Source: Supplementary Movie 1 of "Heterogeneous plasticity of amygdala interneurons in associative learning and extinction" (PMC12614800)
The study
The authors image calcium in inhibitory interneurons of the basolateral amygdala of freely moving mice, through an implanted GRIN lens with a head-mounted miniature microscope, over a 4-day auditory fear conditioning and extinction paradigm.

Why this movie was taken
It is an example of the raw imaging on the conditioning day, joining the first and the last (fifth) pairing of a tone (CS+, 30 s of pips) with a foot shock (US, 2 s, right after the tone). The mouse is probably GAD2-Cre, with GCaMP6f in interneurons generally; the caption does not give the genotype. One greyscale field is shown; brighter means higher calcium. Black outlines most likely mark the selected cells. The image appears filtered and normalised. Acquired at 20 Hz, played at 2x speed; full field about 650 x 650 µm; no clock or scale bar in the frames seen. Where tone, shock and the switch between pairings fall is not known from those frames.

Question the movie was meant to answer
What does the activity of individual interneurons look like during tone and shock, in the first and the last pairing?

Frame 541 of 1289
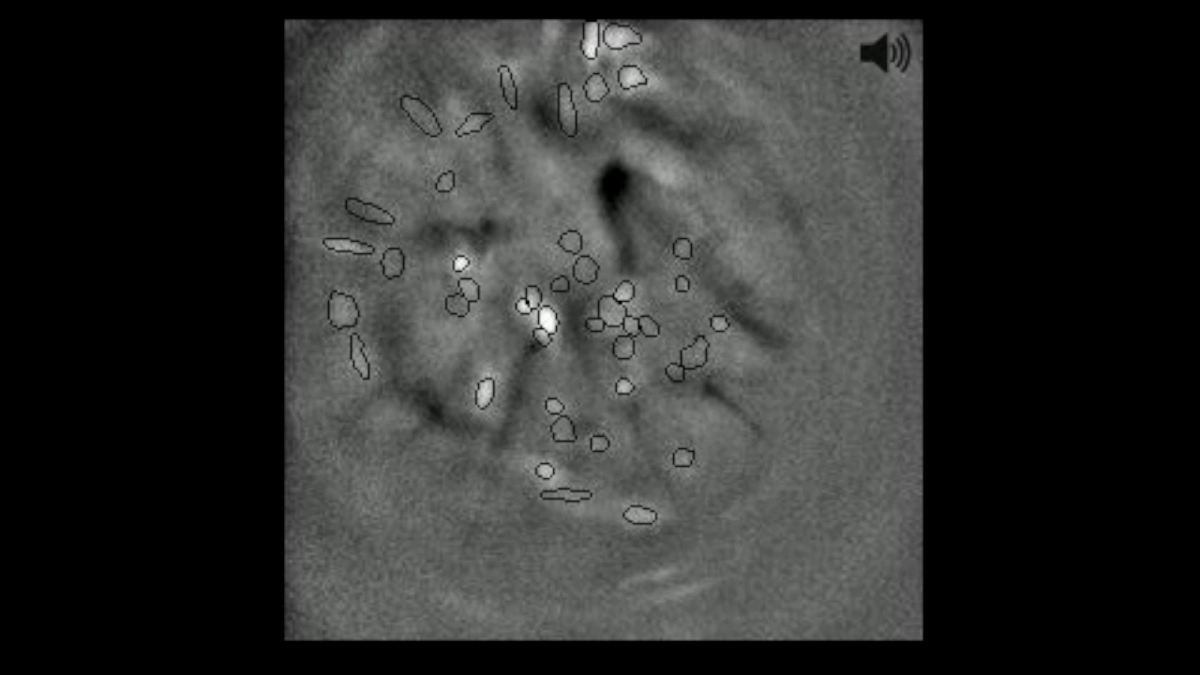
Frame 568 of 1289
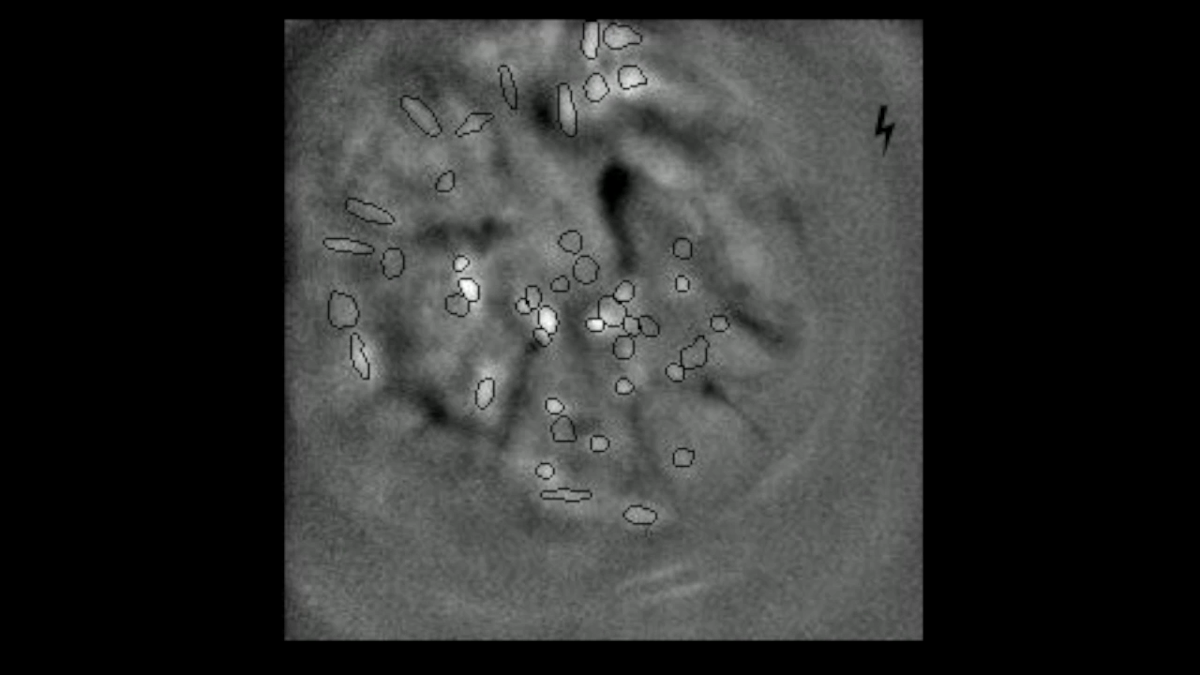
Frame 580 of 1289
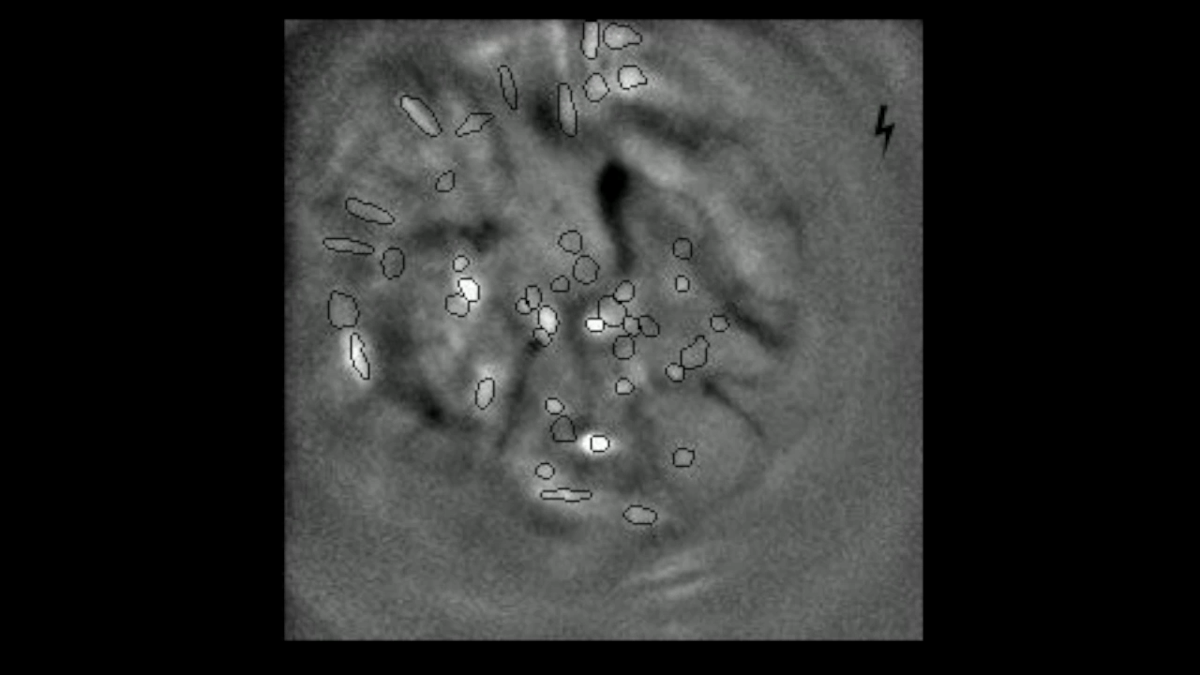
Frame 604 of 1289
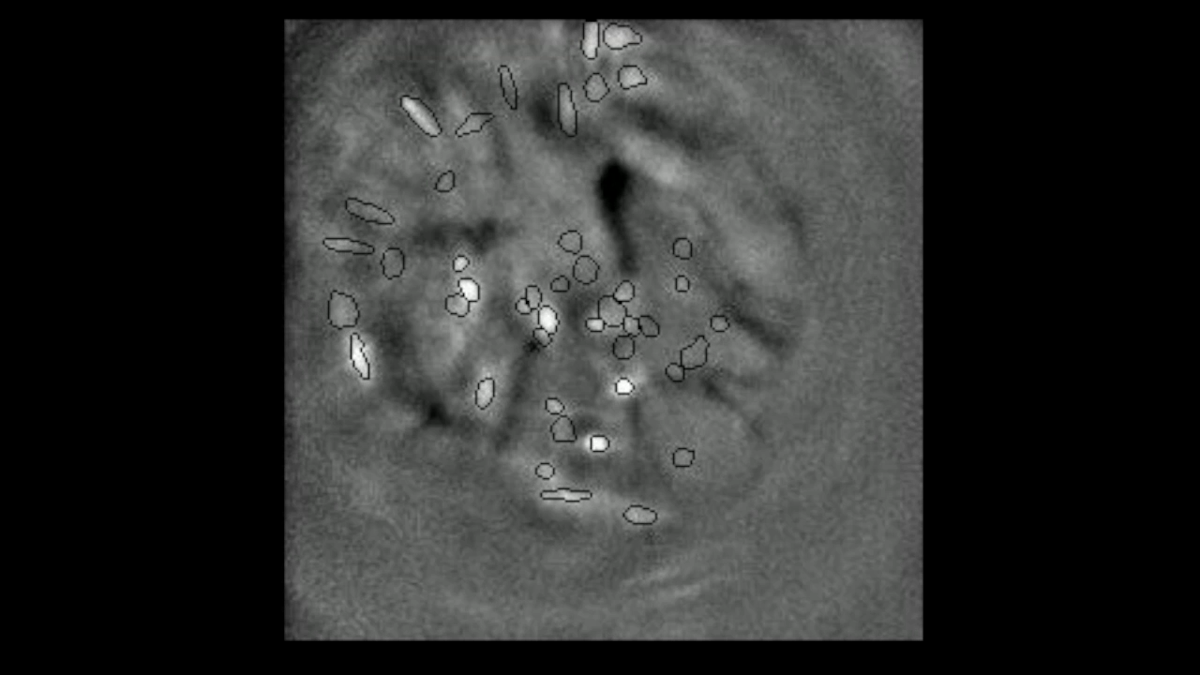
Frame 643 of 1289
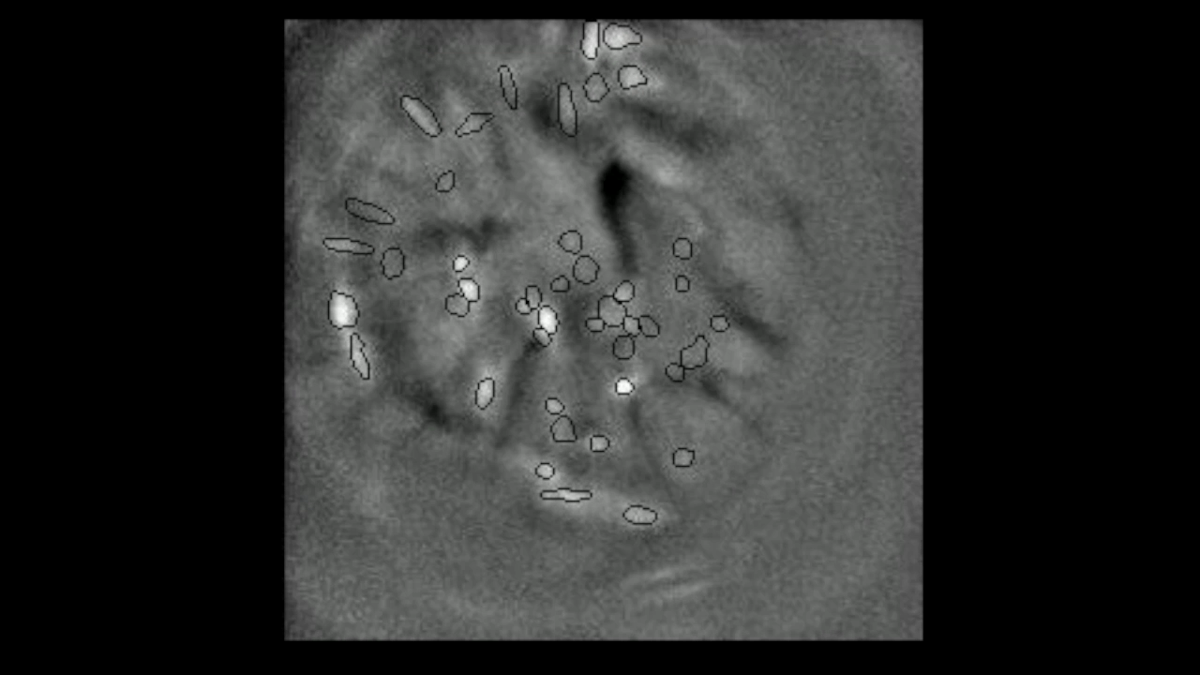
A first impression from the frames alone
A tonically bright interneuron loses calcium at both shocks and then recovers. Seen: this cell is near the display limit throughout both tones. It dims at shock 1 (568-580) and partly recovers by 604-643. It dims again at shock 5 (1213-1219) and is bright again by 1288. Because it starts saturated, the real drop may be larger than it looks. Established: in other work, basolateral amygdala somatostatin and parvalbumin cells are inhibited by shock while VIP cells fire. Inference: this may be a tonically firing cell inhibited by shock-recruited interneurons. The repeat makes chance less likely. A stereotyped focus change when the animal flinches could also repeat, and so could a background-filter effect.

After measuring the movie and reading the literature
A bright amygdala interneuron dims at foot shocks
One steadily bright inhibitory cell in the mouse amygdala dims within about two seconds of both foot shocks shown and then brightens again, most likely as an example of the shock-inhibited class that the paper already reports, although a local optical change at the shock cannot be fully ruled out.

What could not be tested comes first: there is no raw trace, calcium-independent channel or cell identity, and shocks 2-4 are missing. One measurement also speaks partly against a cell-specific effect: of the ten brightest cells, nine dim at shock 1 and seven at shock 5.

With that said, the observation is real. Most eye-catching cells in this movie light up at the foot shock; the flagged cell, 1 of 44, does the reverse at 2 of 2 shocks. It falls from 245 to 217 in 1.9 s and from 238 to 209 in 1.3 s. Steps of the same length inside the tones never exceed 3.3. Recovery is partial after shock 1 and complete after shock 5.

Clipping hides part of the drop: unclipped flank and halo pixels lose roughly 17-29%. Body and halo dim by similar fractions, which simple blur does not do. Vessels shift by fractions of a pixel. A neighbour that flashed equally strongly without a shock left this cell unmoved. Two other bright cells hold at shock 5. Against this, the contrast of tissue just below the cell rises at both shocks and during a dip without shock, although it stays raised after the cell recovers. A local optical or blood-absorption change may therefore contribute.

The first reader's description needs two corrections. The cell was not near-saturated throughout tone 5: it stepped down around tone onset without any shock, then climbed. And 5 of 44 cells, not one, fall clearly at both shocks; touching cells may share light, so fewer may be independent.

A true fall in calcium is the best reading, about 72%. That it reflects less firing is inferred. Tonic firing, synaptic inhibition and recruitment of other interneurons by the shock are all untested.

The paper already covers the class. This is its example mouse. It plots a shock dip in neighbouring cell ID23, reports 36% of 519 interneurons as shock-inhibited, shows inhibited clusters shock by shock and in all nine mice, and states that amygdala interneurons are tonically active. Its map marks this cell as shock-responsive, without sign. Earlier work, read in one review and one primary paper, reports shock inhibition of SOM, PV and other amygdala GABA cells.

So the observation stands as a raw-data illustration of a published result. Nothing new remains except a weak hint that neighbours recover at different speeds, which optical overlap could explain.

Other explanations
1. Local focus, plane, motion or blood-absorption change at the flinch (about 17%). For: 9/10 and 7/10 brightest cells dim; top-edge and lens-edge structures change at both shocks; contrast of the region just below the cell rises at both shocks and in the non-shock dip. Against: measured in-plane shifts at shock are mostly under 0.7 px relative to the tone before it; main-vessel sharpness does not fall (3.03 to 3.11; 3.07 to 3.03); the halo does not brighten as in blur; x and m hold at shock 5; the contrast rise outlasts the dip after shock 5. A multiplicative absorption change would dim body and halo equally and is not excluded.
2. Filter undershoot from brightening neighbours (about 5% as whole cause). For: cell E, about 50 px away, flashes at both shocks. Against: E flashed equally without a shock (104 to 216) and this cell moved 246.4 to 245.9; tissue at the same distance from E changes by a median -1.6, -0.3 and -2.1 (shock 1, shock 5, non-shock) against -22.6, -24.0 and -0.5 in this cell. The joint effect of several cells flashing at once was not isolated.
3. Bleed-through from touching cells r, s, t (about 4% as whole cause). For: r and s dim at shock 1 too, and r-to-cell correlation in tone 5 is 0.59, s 0.70. Against: this cell is brightest; correlations in tone 1 are 0.01 and 0.07; recoveries diverge. Bleed from this cell into them remains possible.
4. Regression from a high baseline or bleaching (about 2%). Against: it recovers, fully after shock 5.
5. VIP-driven inhibition as the mechanism: cannot be tested here; loss of excitation or other GABA input would look the same.

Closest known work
NEAREST: PMC12614800 (source; main passages and figures opened). Same mouse, same field, same response class across five shocks. Differs only in that this cell's own trace and sign are not named. Left as new: nothing beyond pointing to this cell.
PMC10076544 (review; passages opened): reports Wolff 2014 (SOM+ cells inhibited by US; most PV+ cells excited by CS and inhibited by US) and Krabbe 2019 (VIP+ driven by US). Identified types; those originals were not opened.
PMC3391683 (Bienvenu 2012; passages opened): anaesthetised rats, 5 of 11 PV basket cells inhibited by foot shock, AStria-projecting cells -85% (n=3). Spikes, other species and state.
PMC11594530, PMC7019182: search hits only, not opened.

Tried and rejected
Chance step: rejected. In-plane motion as whole cause: no matching shift. Simple defocus: halo behaves unlike blur. Single-neighbour filter crosstalk: not seen in the non-shock E event or in same-distance tissue. Clipping as cause: unclipped pixels fall too. 'All bright cells dim': not rejected as a tendency (9/10 and 7/10), only as a universal rule (x and m hold at shock 5). Local optical or blood change: not rejected. Technical: automatic outlines found 7 of 44 cells, so hand-placed discs were used; one shift script failed and was rerun; first crops missed the target.

